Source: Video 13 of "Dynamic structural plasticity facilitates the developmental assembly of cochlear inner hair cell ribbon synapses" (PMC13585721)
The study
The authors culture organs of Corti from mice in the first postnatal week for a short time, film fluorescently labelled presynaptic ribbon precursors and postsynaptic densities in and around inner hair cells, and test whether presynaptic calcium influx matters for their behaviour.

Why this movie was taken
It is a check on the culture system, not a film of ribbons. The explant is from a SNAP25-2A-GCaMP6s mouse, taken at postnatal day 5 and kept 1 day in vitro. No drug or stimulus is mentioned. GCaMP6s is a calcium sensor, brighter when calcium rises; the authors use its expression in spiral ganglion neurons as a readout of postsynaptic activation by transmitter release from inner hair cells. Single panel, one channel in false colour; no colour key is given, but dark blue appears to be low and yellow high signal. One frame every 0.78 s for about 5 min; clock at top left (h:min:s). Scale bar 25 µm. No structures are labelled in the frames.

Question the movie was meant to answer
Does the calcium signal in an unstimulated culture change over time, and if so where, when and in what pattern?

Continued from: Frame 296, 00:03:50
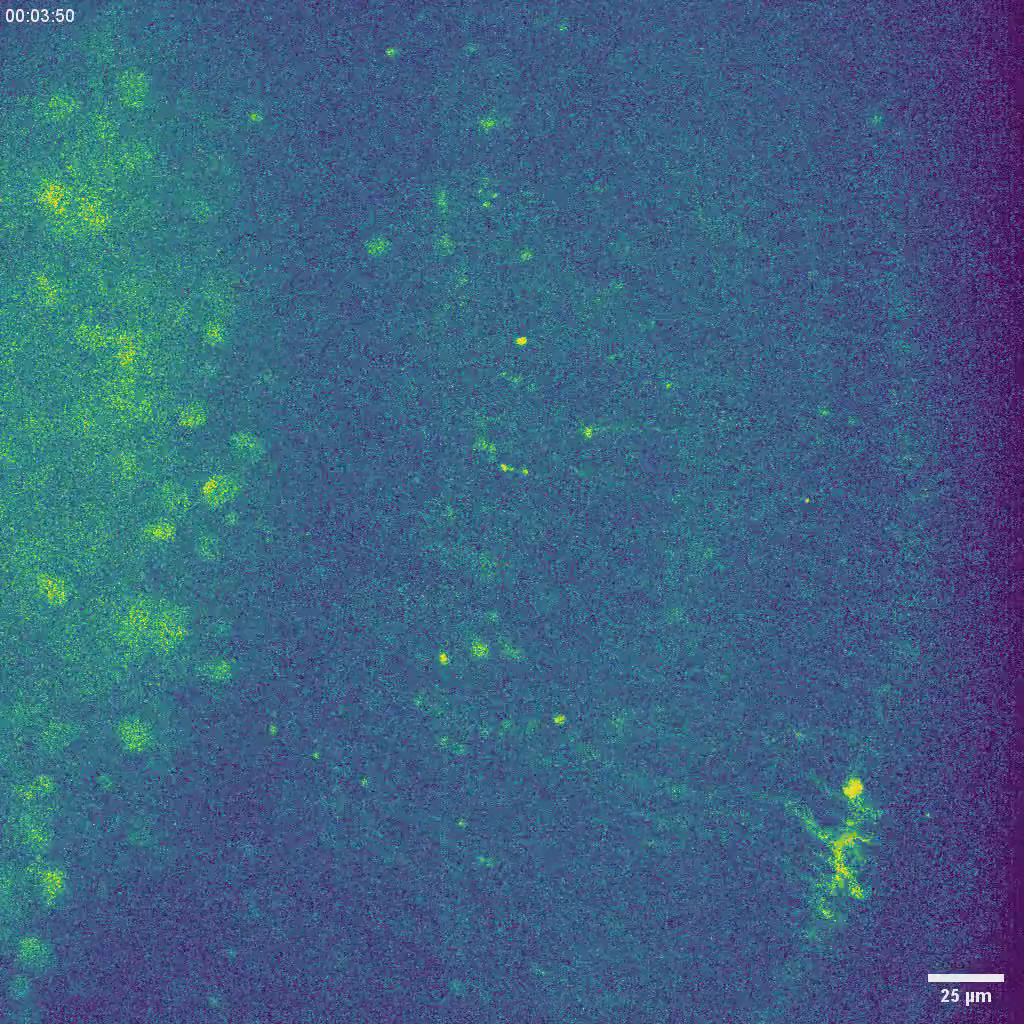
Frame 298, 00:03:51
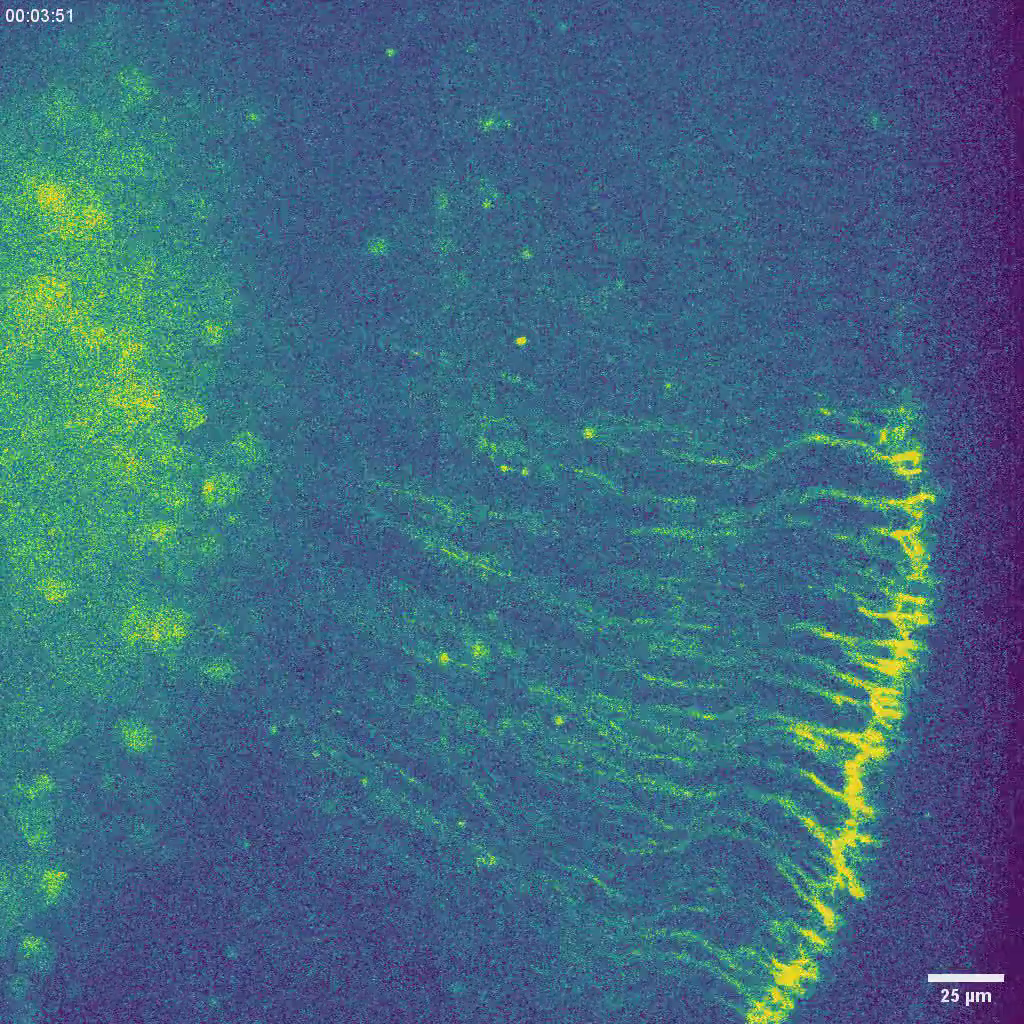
The spiral ganglion fibres beside the round body were starting a large burst. In about 1.5 s, GCaMP6s activity grows from roughly 50 µm to more than 200 µm of the presumed inner hair cell row, continuing out of view.

Recruitment is patchy. Within the first 0.78 s the main stretch extends both ways, while a separate group about 35 µm long lights up ahead of it, across some 20 µm of weak terminals, and the gap then fills. The burst at 132 s formed in the same patchy way. A relay between neighbouring cells would not be expected to skip terminals, so hair cells probably share a broad drive and cross threshold at different times; a second trigger site remains possible.

Radial fibres become traceable for about 175 µm, and the deep ganglion glow rises modestly in the first step and strongly in the second. Spikes conduct in milliseconds, so this lag probably reflects slower somatic calcium accumulation and sensor response, plus later recruitment of more fibres.

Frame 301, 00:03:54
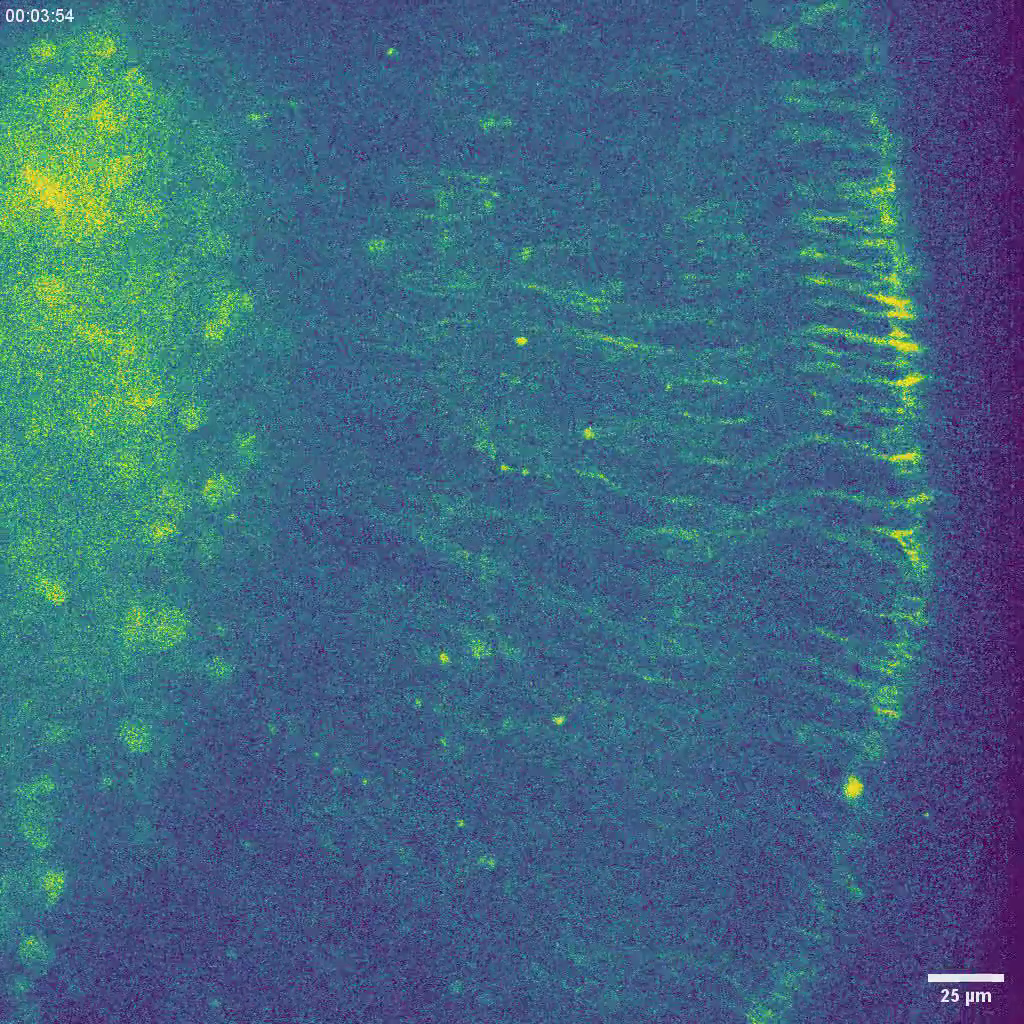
The spiral ganglion fibres now carry the burst along the presumed inner hair cell row as a moving band of activity. Over about 2.3 s the leading edge recruits some 130 µm of terminals in sequence, roughly 30-70 µm per frame, until it reaches the edge of the field, while those around the round body, where the burst began, fade first. GCaMP6s is weaker at the far edge, suggesting fewer spikes or less glutamate there.

This ordered travel averages close to 60 µm/s, much like the wave at 53 s but in the opposite direction. It matches the spread of activity along inner hair cells in living mice, which outruns supporting-cell waves by about threefold (PMC11695946). Hair cells probably reach threshold in succession, with release ending behind the front, though what passes between them is not visible and is unknown.

The ganglion activity shifts the same way: its brightest somatic region moves alongside the new stretch, and an edge soma that also fired in earlier bursts of this part of the row lights up again and stays bright, while the glow behind dims slightly. Neighbouring terminals thus appear to map onto neighbouring cell bodies, preserving row order, as tonotopic wiring requires. The round body stays saturated as nearby terminals empty.

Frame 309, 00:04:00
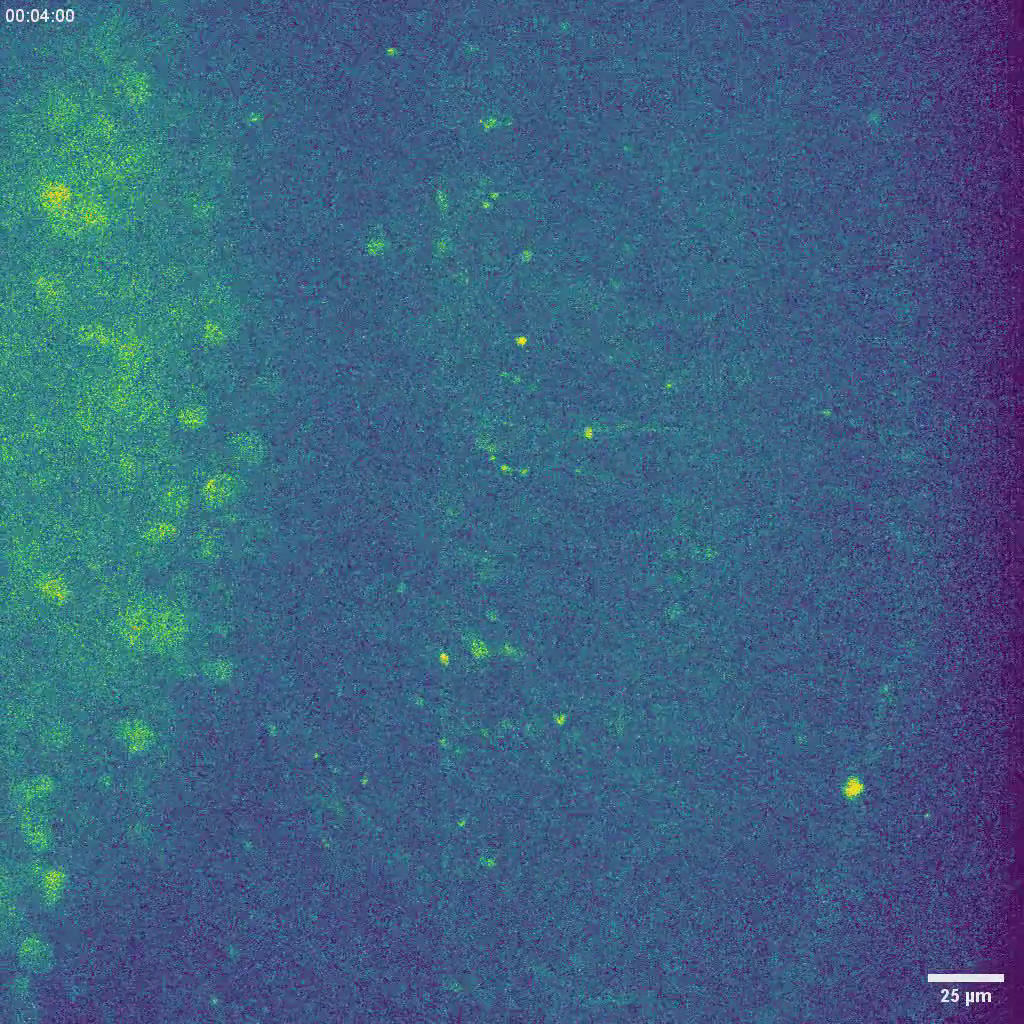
The spiral ganglion fibres shut the burst down along the presumed inner hair cell row in view, while the front itself appears to leave the field. GCaMP6s drops in most terminals together, by roughly half per frame, leaving only faint traces by 3:56 and near baseline by 3:57, which is close to the sensor's own decay once glutamate release has stopped. The terminals at the field's edge, where the front arrived last, hold up longest and are the brightest in the row at 3:55-3:56. The band therefore probably kept travelling beyond view, and the movie cannot show where it stopped.

The ganglion agrees: its end facing that edge is among its brightest parts as the rest fades. A soma near the opposite end of the ganglion also lights up at about 3:55, so the burst may have spread out of view in the other direction too.

The radial fibres fade with their terminals, while the ganglion glow is still clearly raised at 3:56 and takes a few more seconds to settle, again fitting slower calcium clearance from cell bodies. The edge signal that lit up during the burst shrinks back by about 4:00, so most of it was transient. Two somata within the brightest region stay bright to 4:00, as expected from strong expression or raised resting calcium. The round body again does not follow the row.

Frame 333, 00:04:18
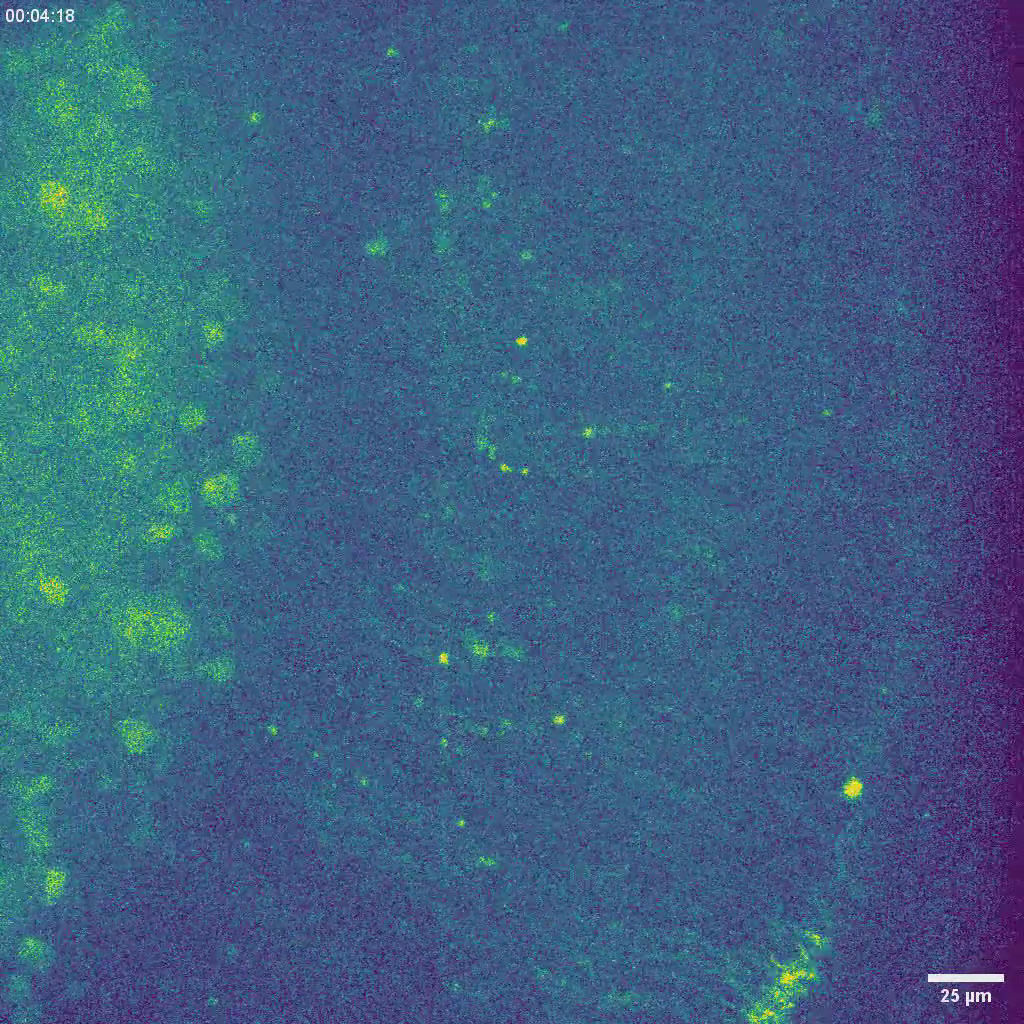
The spiral ganglion fibres rest for about 17 s after the last burst, then begin firing again at both ends of the row in view. At 4:13-4:15 GCaMP6s rises in terminals along only about 15 µm where the presumed inner hair cell row leaves the field beyond the round body, and the ganglion end facing it brightens, including one edge soma. At 4:16-4:18 the opposite end fires along some 40 µm, with the matching ganglion end. Such separate sites within seconds of each other are probably independent triggers.

By 4:18 the first end is active again, now along about 40 µm and continuing out of view. These terminals at the field's edge had been quiet for only about 5 s, so some endings can respond again very soon, or more of a larger event outside the field has now come into view. Roughly four neighbouring hair cells in view are probably releasing glutamate together.

Faint radial fibres run perhaps 60-70 µm back from the site, and no soma clearly brightens yet. As at 230 s, this may be only an onset, so its final size is open. Between events the ganglion somata and glow hold nearly steady, so what remains is baseline expression or resting calcium. The terminals beside the round body, which started the last burst, stay mostly dark.

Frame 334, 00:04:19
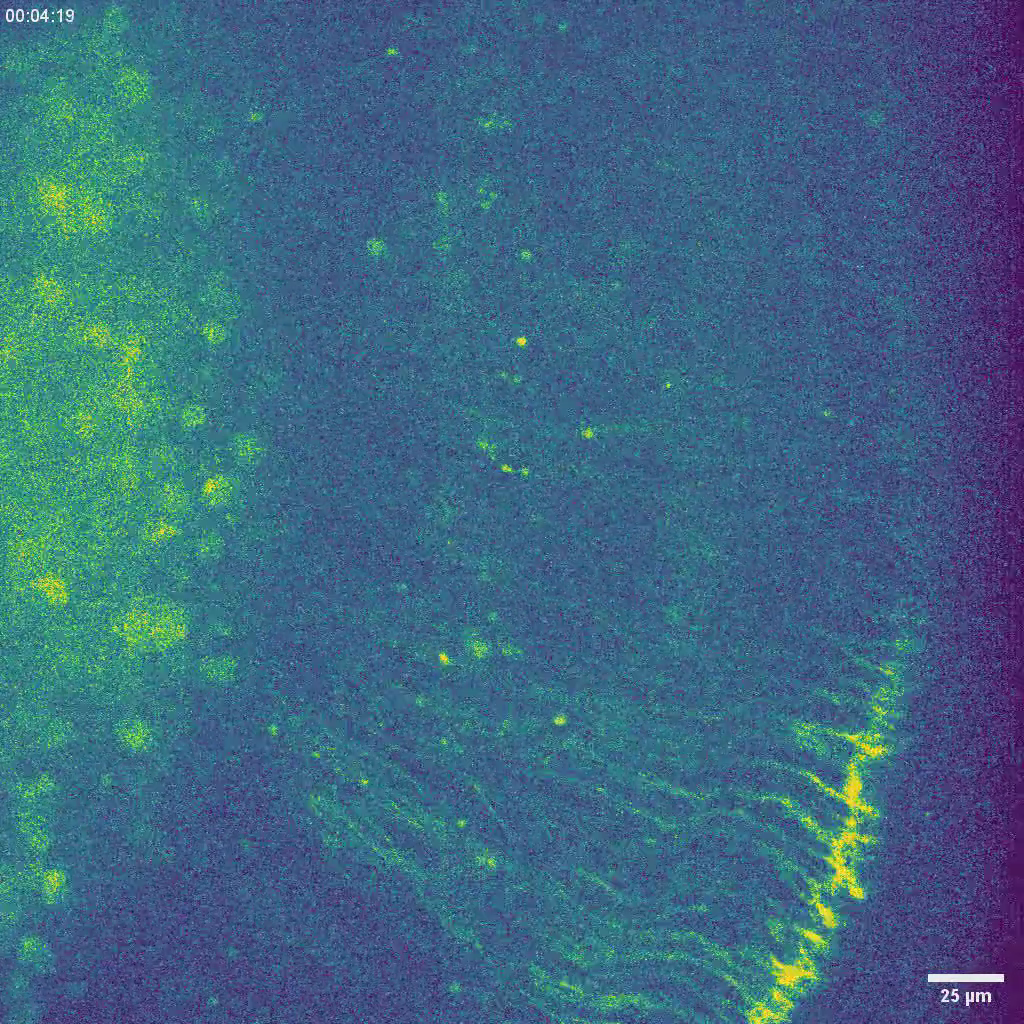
The spiral ganglion fibres turn the small onset at 4:18 into a large burst within about a second. GCaMP6s activity expands from roughly 40 to 150 µm of the presumed inner hair cell row in view, past the round body, with terminals fainter at the advancing end. An advance of more than 100 µm in one frame outpaces both supporting-cell calcium waves and the average spread along inner hair cells in living mice (PMC11695946), so many hair cells are probably crossing threshold nearly together, spreading from a site at or beyond the field edge.

The terminals beside the round body started the last burst but join this one as followers, so no single site paces the network.

Radial fibres can now be followed up to about 170 µm toward the ganglion, whose deep glow and several interior somata brighten, probably as spikes arrive. Most edge somata barely change, as do ganglion cells farther along, so the volley reaches only part of the population. The round body remains unreadable among saturated terminals.

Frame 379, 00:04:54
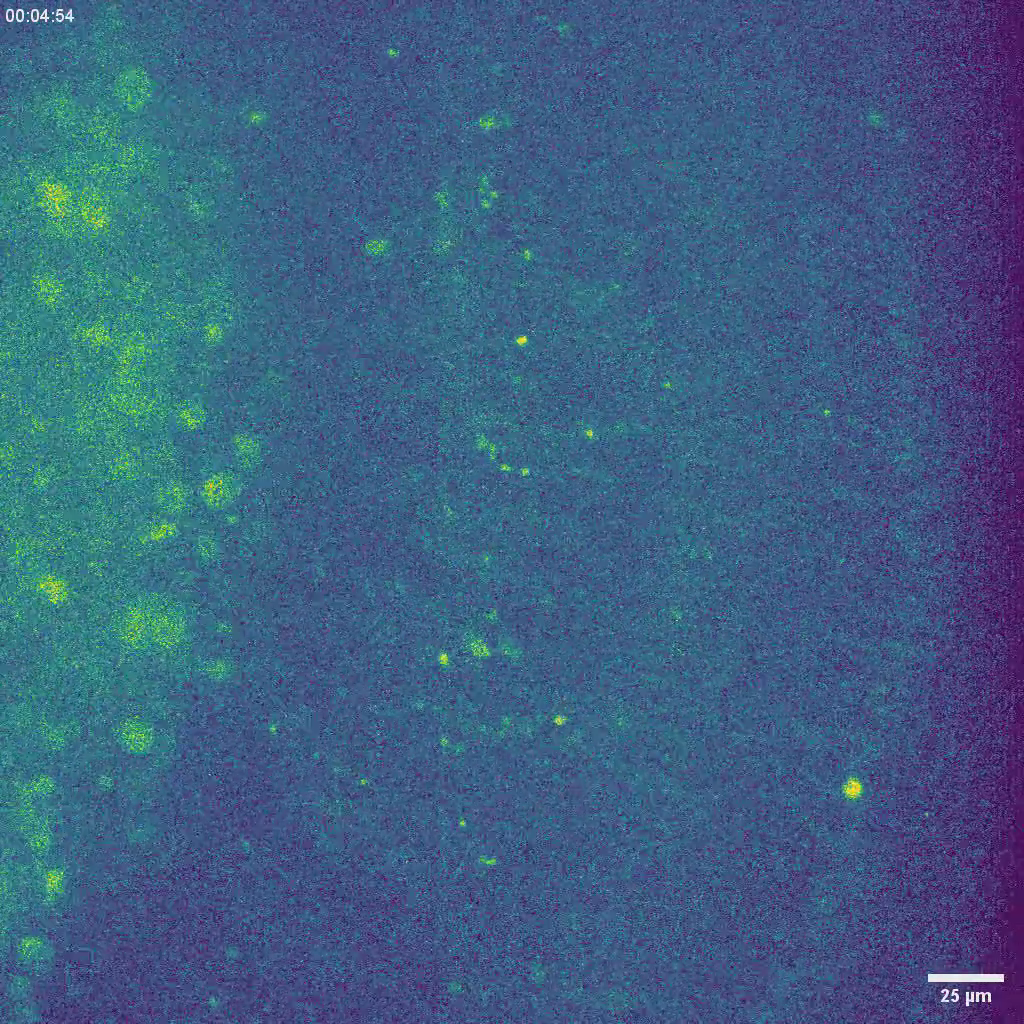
The spiral ganglion fibres end the burst and rest, then fire only weakly before falling silent again. The burst advances only a little farther along the presumed inner hair cell row, to about 160 µm in view by 4:21, and its front terminals are the last to fade. By 4:25 GCaMP6s is back near baseline in the terminals and radial fibres, and the deep ganglion glow and interior somata have dimmed. In view the burst lasted about 4 s, like the others.

After about 24 s of quiet, a faint flare appears at 4:47-4:48 in terminals along roughly 35 µm of the row, just beyond the round body. It peaks and is gone within about 2 s without spreading, so it is a small event in its own right and neither the tail nor the onset of a large one. Short lengths of its fibres are visible, but the ganglion shows no matching rise. A few hair cells probably released little glutamate, and any spikes reached too few somata in focus to be seen.

The round body again stands alone and bright beside a silent row, so its high signal does not need ongoing synaptic drive.

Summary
Spiral ganglion neurons in this unstimulated P5 explant fire recurrent bursts, so hair cell to neuron transmission probably survived a day in culture. GCaMP6s first dimmed broadly, mostly as bleaching would. Then, from about 0:21, calcium repeatedly rose in fibre endings along the presumed inner hair cell row and in radial fibres. About twenty episodes crossed the roughly 350 µm of row in view. Large ones came at 0:21, 0:49-0:59, 1:26, 1:38, 1:49, 2:11-2:17, 2:36-2:40, 3:06, 3:50-3:56 and 4:19-4:23; smaller flares at 0:37, 1:19, 1:22, 1:45, 2:10, 3:26, 3:30, 4:14, 4:17 and 4:47 recruited 60 µm or less. Most lasted 2-5 s, with silences from about 2 to 26 s between them.

Neighbouring endings fired together, as expected if adjacent hair cells depolarise together and release glutamate. In other immature cochleae, ATP from supporting cells triggers potassium release that supplies this drive (PMC7015667); here neither supporting-cell nor hair cell signals are visible. In large bursts part of the ganglion brightened, then cleared more slowly than the endings. By 4:54 the row was quiet, with basal signal left in the somata.

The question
Yes, and the movie answers it clearly for where, when and in what pattern. Calcium changes as brief, irregular bursts, strongest in the endings along the presumed hair cell row, weaker in radial fibres and patchy in the ganglion. Starting site, extent and direction vary: at 0:49-0:57 a wave crosses the whole field, at 3:51-3:54 a band moves the opposite way, and 2:36 shows spread from the middle. Somata still respond after the early fade, so bleaching does not explain the bursts.

It answers only partly why. With no blocker or hair cell signal, glutamate as the cause and a supporting-cell trigger remain inferences, and one explant cannot show how typical this is.

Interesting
The waves run at hair cell speed. Both advanced at about 50-60 µm/s on average, like spread along inner hair cells in living mice (61 ± 38 µm/s) and faster than supporting-cell waves there (22 ± 8 µm/s, PMC11695946). Some steps were faster, and at 2:12 and 3:51 a separate group lit ahead of the front before the gap filled. I am confident of the speed, less of the cause. Faster imaging of supporting cells, hair cells and fibres together, with purinergic blockers, would test it.

Row position maps onto the ganglion. Across bursts throughout the movie, the ganglion part that brightened followed the position of the active endings in order. One edge soma responded mainly to bursts of one stretch of the row. Confidence is fairly high for the order, lower for single cells, because most somata are out of focus. Sparse labelling could trace single fibres to their somata.

Recovery is short. Broad stretches fired again after about 9-11 s, at 1:28-1:37 and 1:40-1:49, so where a burst stops is probably set more by its drive than by a long refractory period. Confidence is moderate, since the first of two bursts may have been weak. Paired ATP puffs at varied intervals would measure it.

